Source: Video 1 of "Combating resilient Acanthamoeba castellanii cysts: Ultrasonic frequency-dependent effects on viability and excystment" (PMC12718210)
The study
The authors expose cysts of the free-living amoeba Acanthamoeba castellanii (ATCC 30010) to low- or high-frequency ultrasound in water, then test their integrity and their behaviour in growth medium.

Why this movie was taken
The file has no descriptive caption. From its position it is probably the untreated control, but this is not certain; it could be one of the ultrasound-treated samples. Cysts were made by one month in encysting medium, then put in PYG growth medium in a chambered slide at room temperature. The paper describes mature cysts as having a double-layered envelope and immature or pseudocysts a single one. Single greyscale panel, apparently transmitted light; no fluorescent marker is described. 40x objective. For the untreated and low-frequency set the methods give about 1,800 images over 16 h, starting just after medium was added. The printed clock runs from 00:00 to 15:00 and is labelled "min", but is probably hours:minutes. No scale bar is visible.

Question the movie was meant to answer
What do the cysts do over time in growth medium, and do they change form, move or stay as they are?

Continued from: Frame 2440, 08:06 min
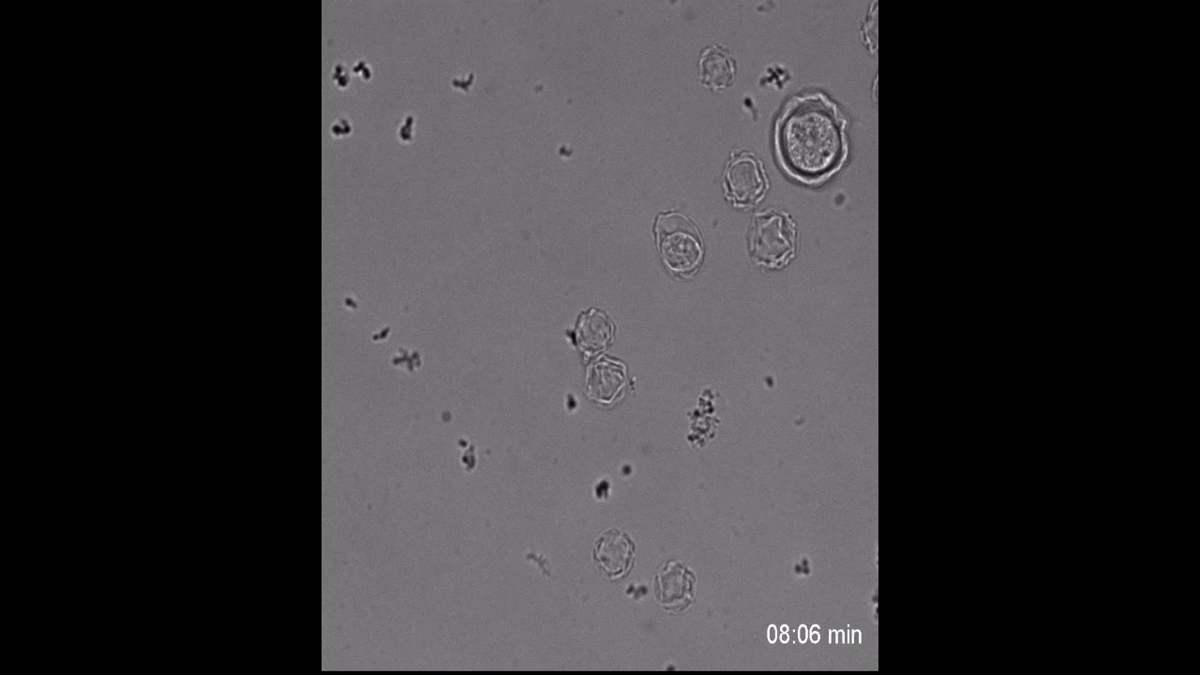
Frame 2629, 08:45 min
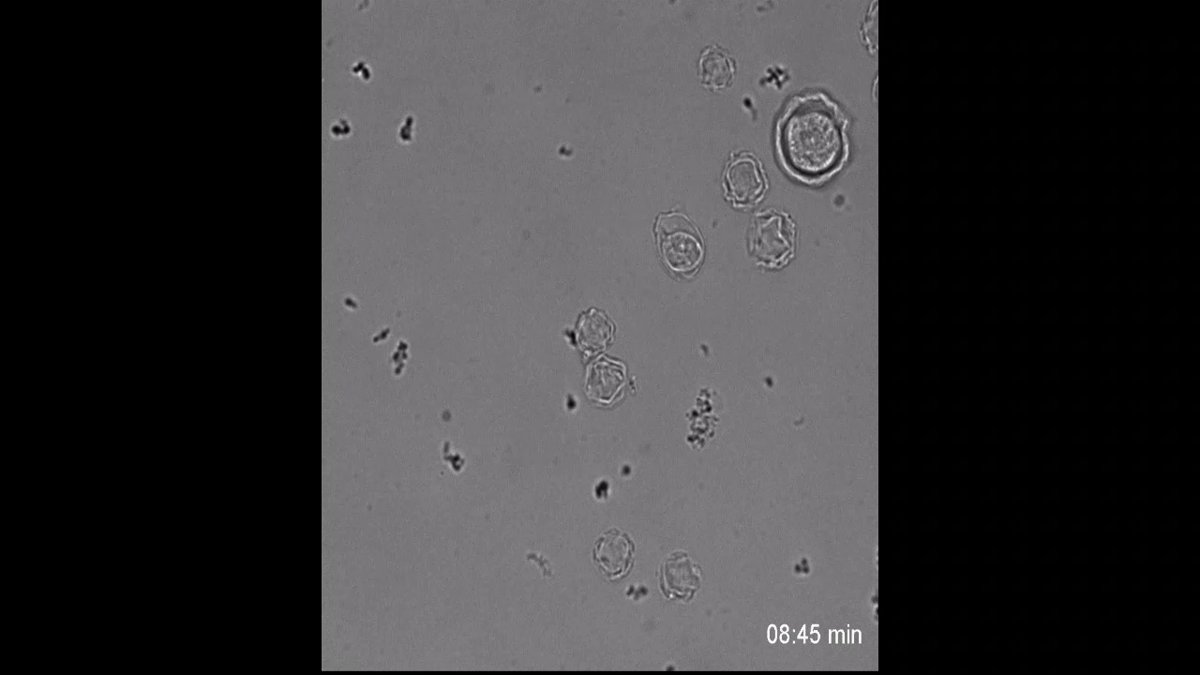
A trophozoite passes through again, this time without a cyst attached. At 08:18 a granular, lobed cell with pale round inclusions and a thin pale margin lies beside the scattered particles far from the large cyst. At 08:21 a cell with the same two dark bodies along one flank is at the field's edge, and by 08:24 it has gone. If these are one cell, it covered more than seven cyst widths in three clock units, over 35 µm per minute if a cyst is 15 µm and the clock reads hours:minutes. That is several times the pace of the first crossing, so a loosely attached cell helped along by fluid, or two similar amoebae, cannot be excluded. Most settled objects hold still, so no general current carried it.

The cell disturbs what it crosses. Two particle clusters in its track change shape or shift, and one then creeps back toward its old place by 08:27, so they were pulled and released. Another particle, where the cell lay at 08:21, is gone afterward, either engulfed or carried away on the surface. Meanwhile a walled cyst slides along the nearby edge from 08:15 to 08:21 and displaces a particle there. An unseen part of an amoeba could be towing it, but no contact is visible.

No cyst in view released this cell, and every cyst stays closed. The large one keeps rearranging its granules without filling its wall, and the loose small cyst only rolls and shifts a fraction of its width.

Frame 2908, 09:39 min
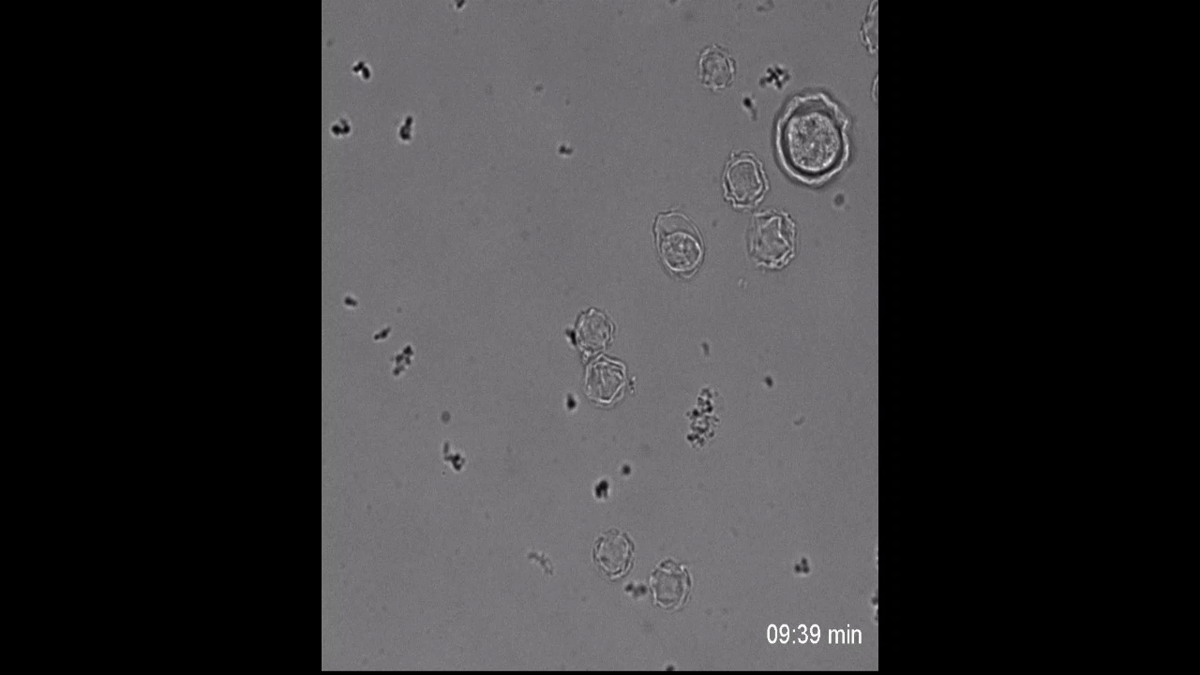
No cyst in view excysts, but a trophozoite skirts the field's edge, far from the large cyst. It is absent at 09:06, reaches in at 09:09 with a granular body and a spiky margin that probably shows acanthopodia, has shifted about a body length along the edge by 09:12, and is gone by 09:15. The nearest settled debris does not move, so it crawls rather than drifts. If the clock reads hours:minutes, the visit lasted less than nine minutes, fitting an amoeba that can cross a body length within minutes.

A pale, double-contoured outline follows directly behind the cell at 09:12. It is probably a cyst towed at the rear, which would match the towing seen in the first crossing, though only part of it enters the field.

The loose small cyst creeps less than half its width toward a pair of particles, its folds changing as it rolls. The large cyst still shifts its granules behind a closed wall without refilling it, and the smoother-walled cyst is unchanged.

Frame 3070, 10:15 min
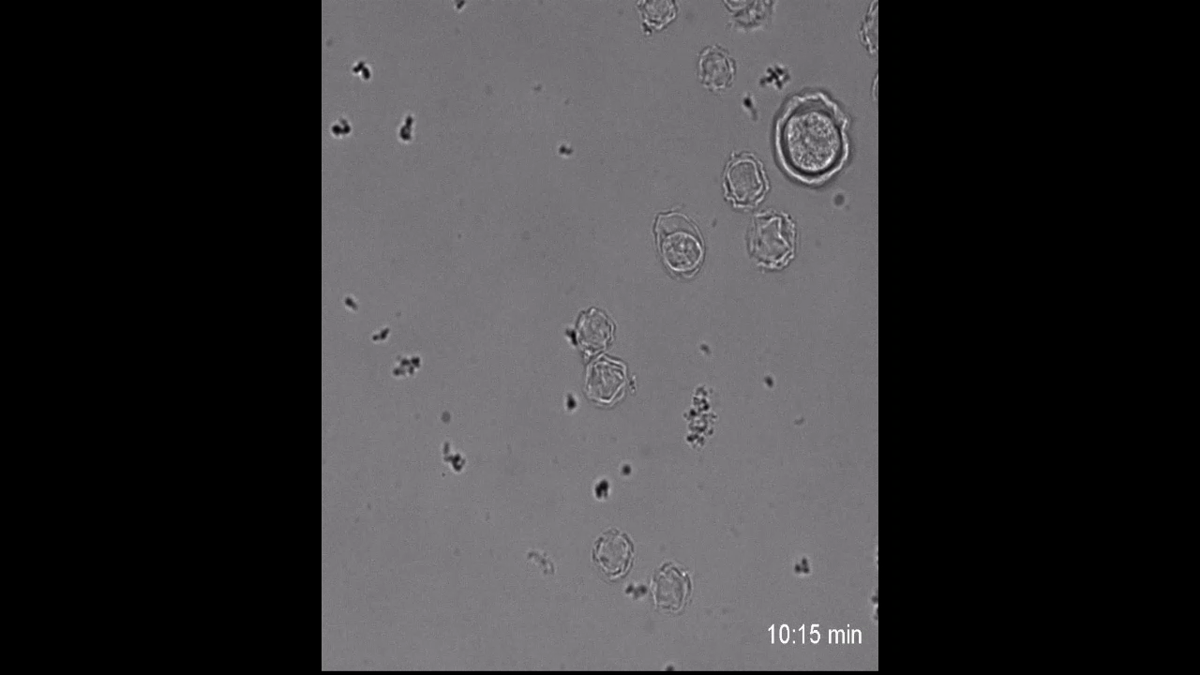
No cyst in view excysts, but two bodies arrive together at the field's edge near the large cyst, absent at 10:09 and present at 10:12. One has a crumpled, cyst-like wall with a dark particle attached. The other, only partly seen, combines pale wall-like folds with a granular fringe that is spiky at 10:12 and 10:15, like the margin of the trophozoite seen at 09:09. The nearest settled cyst and debris do not move, so a general current is unlikely to have brought them. A trophozoite towing cysts therefore probably explains the arrival, the fringe being the one edge of the cell in view. Debris or a cyst lying out of focus remains possible while the cell body stays hidden.

The large cyst still rearranges its granules without its cell body expanding into the gap, and the smoother-walled cyst keeps its confined contents. The loose small cyst rocks and turns slightly beside the paired particles, its wall closed, so its movement still looks passive.

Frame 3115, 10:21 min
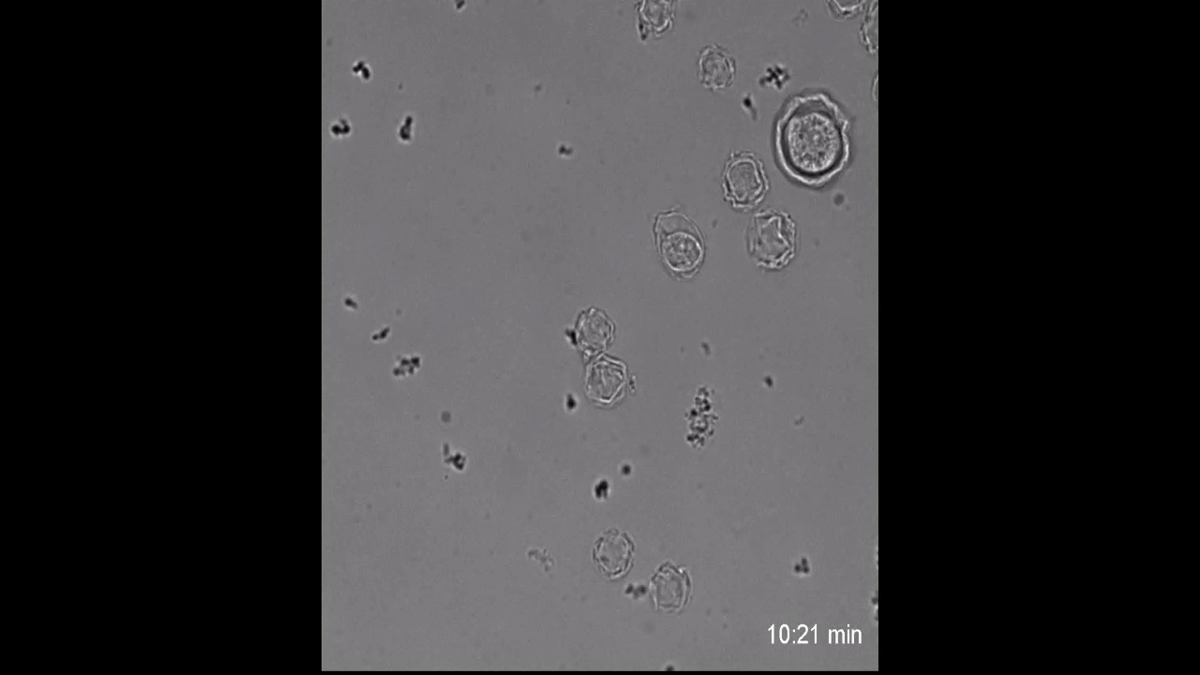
No cyst excysts, but the partly seen body along the edge near the large cyst moves on. By 10:18 its granular fringe is no longer in view, leaving a pale curved wall with a small dark tag. By 10:21 a similar folded wall lies roughly two cyst widths farther along, almost against another cyst, and the tag has been left behind on the glass. If this is the same object, it is probably a cyst being carried. The cyst with the attached dark particle only turns slightly, as dropped cargo would, and the nearest settled cyst and debris hold still, so a general current remains unlikely. A trophozoite just outside the field is probably towing it, with the fringe having been part of that amoeba, although the cell itself is out of view.

The large cyst keeps reshuffling its granules inside an unchanged body outline and gap, no more coarsely than before, so nothing suggests refilling of the wall. The smoother-walled and loose small cysts are essentially unchanged.

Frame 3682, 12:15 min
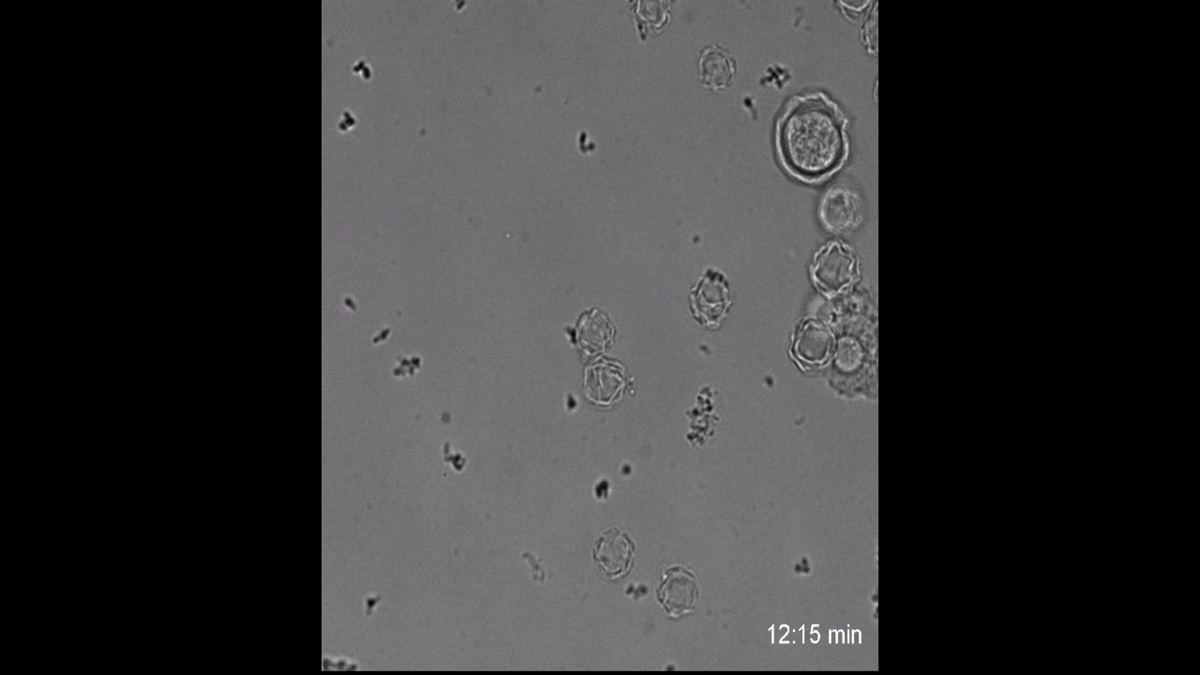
Trophozoites carrying cysts now act in full view. At 10:39 one reaches into the corner farthest from the large cyst, towing a double-walled cyst, and is gone by 10:45, leaving dark particles behind. At 11:51 a broad, flattened cell with a ragged margin enters from the same side. By 11:57 it carries two double-walled cysts at its rear, and a particle from its path now sticks to one of them.

The cell then sweeps up cysts. Its front meets the smoother-walled cyst at 12:06. By 12:12 that cyst lies at the rear, its granular body still enclosed, and two resting double-walled neighbours have been gathered as well. The cell has thus passed its cargo from front to back while advancing, as an actin-driven rearward surface flow would do. The particle-studded cyst comes off by 12:15. Closed cysts towed at the rear favour surface adhesion; engulfment is not evident.

From 11:57 to 12:15 the cell covers about nine cyst widths, roughly 7–8 µm per minute if a cyst is 15 µm and the clock reads hours:minutes, while nearby debris holds still. A round pale inclusion, about half a cyst wide, keeps nearly the same size, so it is not caught emptying and its identity is open.

At 12:15 two pale bodies are out of focus, one at the end of the cyst chain and one beside the amoeba; either could be the smoother-walled cyst. The large cyst stays closed, and no cyst is seen releasing these amoebae.

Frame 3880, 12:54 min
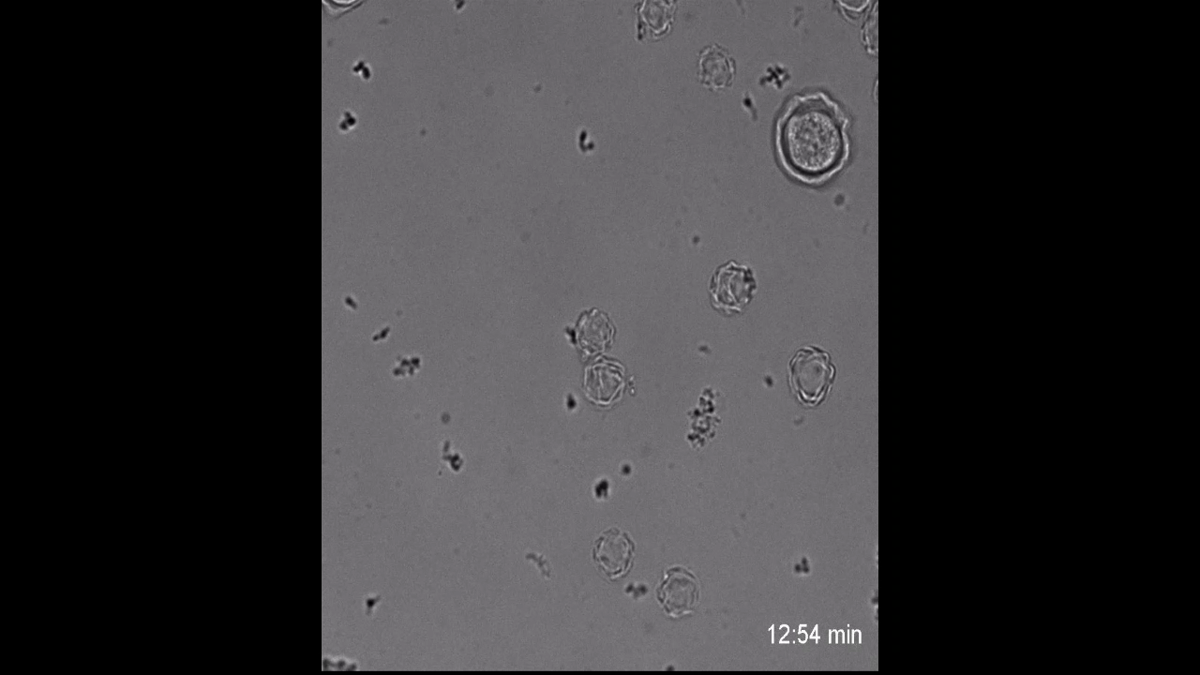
The trophozoite leaves the field by 12:21 and takes the three newly gathered cysts with it, including the smoother-walled one, whose fate is now lost. One of the double-walled cysts it had brought into the field is left close to where it lay. Nearby debris holds still, so crawling with cysts stuck to its surface still fits better than flow. Cargo left outside the departing cell supports loose surface adhesion over engulfment, at least for that cyst, and the exchange shows one amoeba picking up some cysts while shedding others within minutes, if the clock reads hours:minutes.

The freed cyst shifts and turns slightly until about 12:27, then rests with its double wall closed. The particle-studded cyst, also cargo that was shed, rolls about a quarter turn, mostly by 12:42, and creeps roughly half its width; its particles turn with it, showing that they adhere to its wall.

The large cyst, which lay close to the cell's route but was not picked up, keeps rearranging its granules without refilling its wall, and no cyst excysts.

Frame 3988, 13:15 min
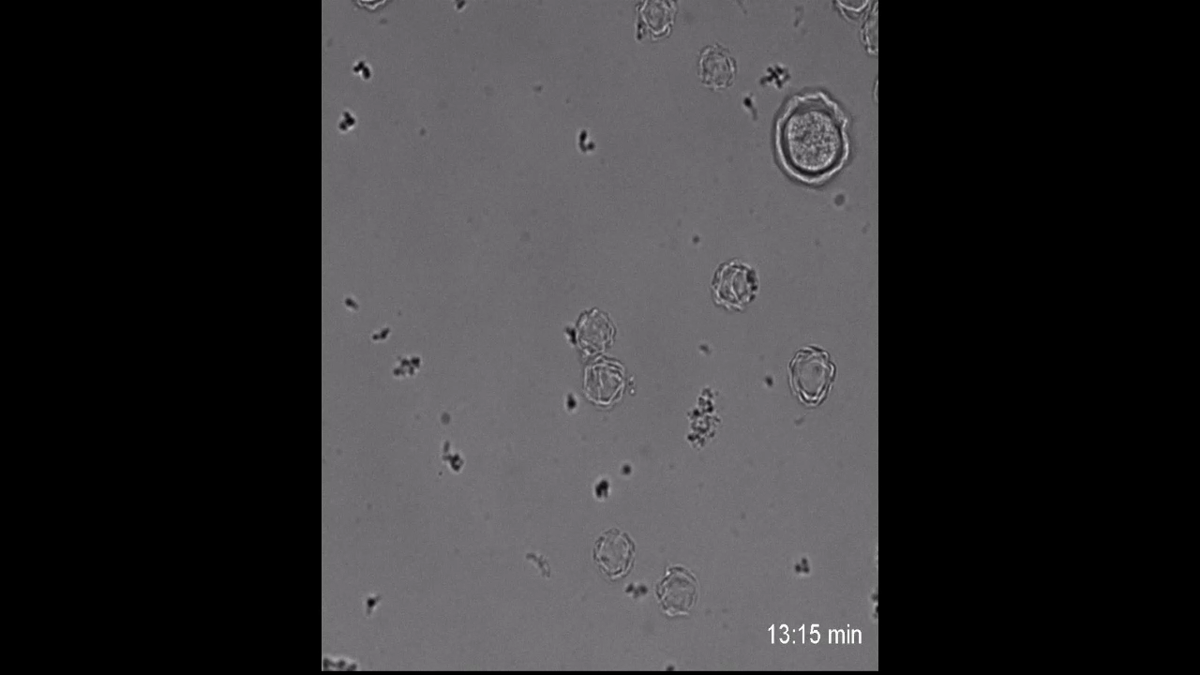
The cysts return to quiet once the trophozoite has gone: none excysts, and no amoeba enters view. With the tow removed, the double-walled cysts nearly all keep their positions and wall folds, including the one left behind, so they evidently rest stably on the glass unless disturbed. This supports the view that the earlier long-distance transport depended on the amoeba.

The particle-studded cyst creeps by only a small fraction of its width and tilts slightly. Its dark particles spread into a clearer row along the same side, consistent with slight rolling while they stay stuck to the wall. A cyst cut off by the field's edge, far from the large one, slides along that edge, mainly after about 13:06. Nearby debris does not move, so it could be loosely attached or pulled by an amoeba out of view.

The large cyst still changes its granule pattern behind a stationary wall, with the gap unfilled. If the clock reads hours:minutes, that is over 13 hours in medium without visible progress toward exit, though slow excystment remains possible.

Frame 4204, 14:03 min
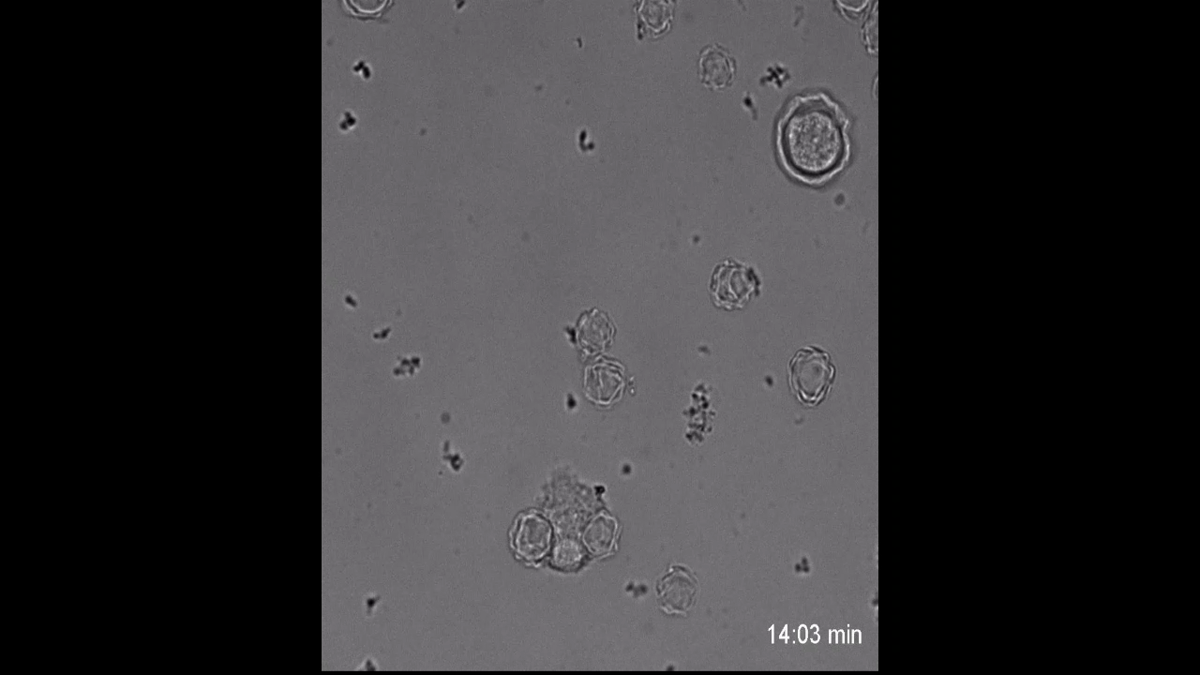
A loaded trophozoite crawls back in, carrying one double-walled cyst; whether it is one of the earlier amoebae cannot be told. Its ragged margin enters by 13:42, and from 13:45 to 13:57 it covers about four cyst widths (roughly 5 µm per minute if a cyst is 15 µm and the clock reads hours:minutes). It then nearly halts against a resting double-walled cyst. By 14:03 that cyst has been drawn about half its width with the cell, while its neighbour stays put, so it is probably adhering to the amoeba.

The ragged front spreads thinly ahead, probably with acanthopodia, while the cyst cargo trails at the rear and flanks. In other amoebae, surface-bound particles collect at the rear as the cell advances. A round pale body with no folded wall sits at the rear behind a smooth, dark outline, and a second, smaller one lies further forward at 13:51. These could be vacuoles, thick rounded cytoplasm or part of a second amoeba. As the cell slows it becomes more compact. Debris in its path disappears, picked up or hidden.

The far edge cyst slides back and forth and rolls, dark spots inside it changing place, so this amoeba cannot be its tow. No cyst opens, and the large one remains unfilled.

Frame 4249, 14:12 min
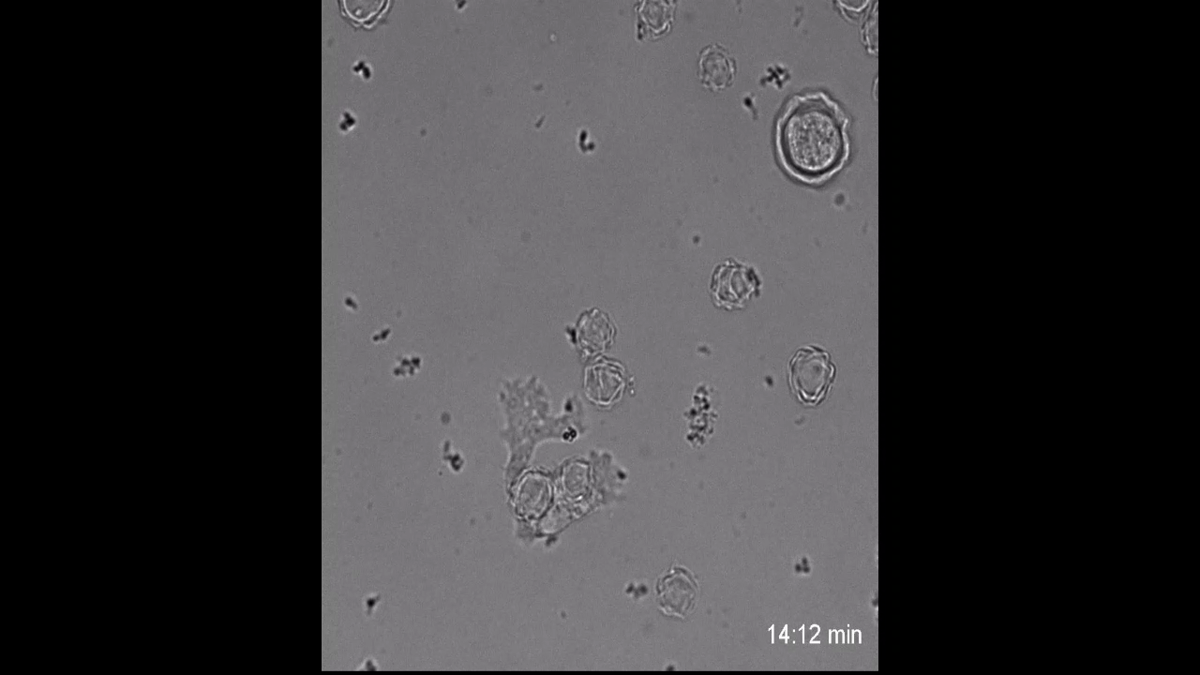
The trophozoite drops its single ragged front and spreads over the glass in competing directions. It gathers into a compact mass by 14:06, part ragged and part smoothly rounded, fans out a thin sheet by 14:09, and by 14:12 sends one broad lobe ahead on a narrow stalk past a cyst and a second lobe toward the opposite flank. Actin-driven protrusion probably pushes out both lobes. A side arm of the leading lobe reaches dark particles, and the flank lobe touches another. The stalk could belong to one stretched cell, to separating daughters, or to two overlapping amoebae. The rounding before the spreading would suit division, but no nucleus or spindle can be seen.

The newly caught cyst is now towed about one and a half times its own width with the cell, confirming that it adheres, and both double walls stay intact. The round pale body at the rear deforms into an elongated pale region, so it is a vacuole, thick cytoplasm or a second cell rather than a walled cyst.

The large cyst stays closed and unfilled, and no cyst excysts.

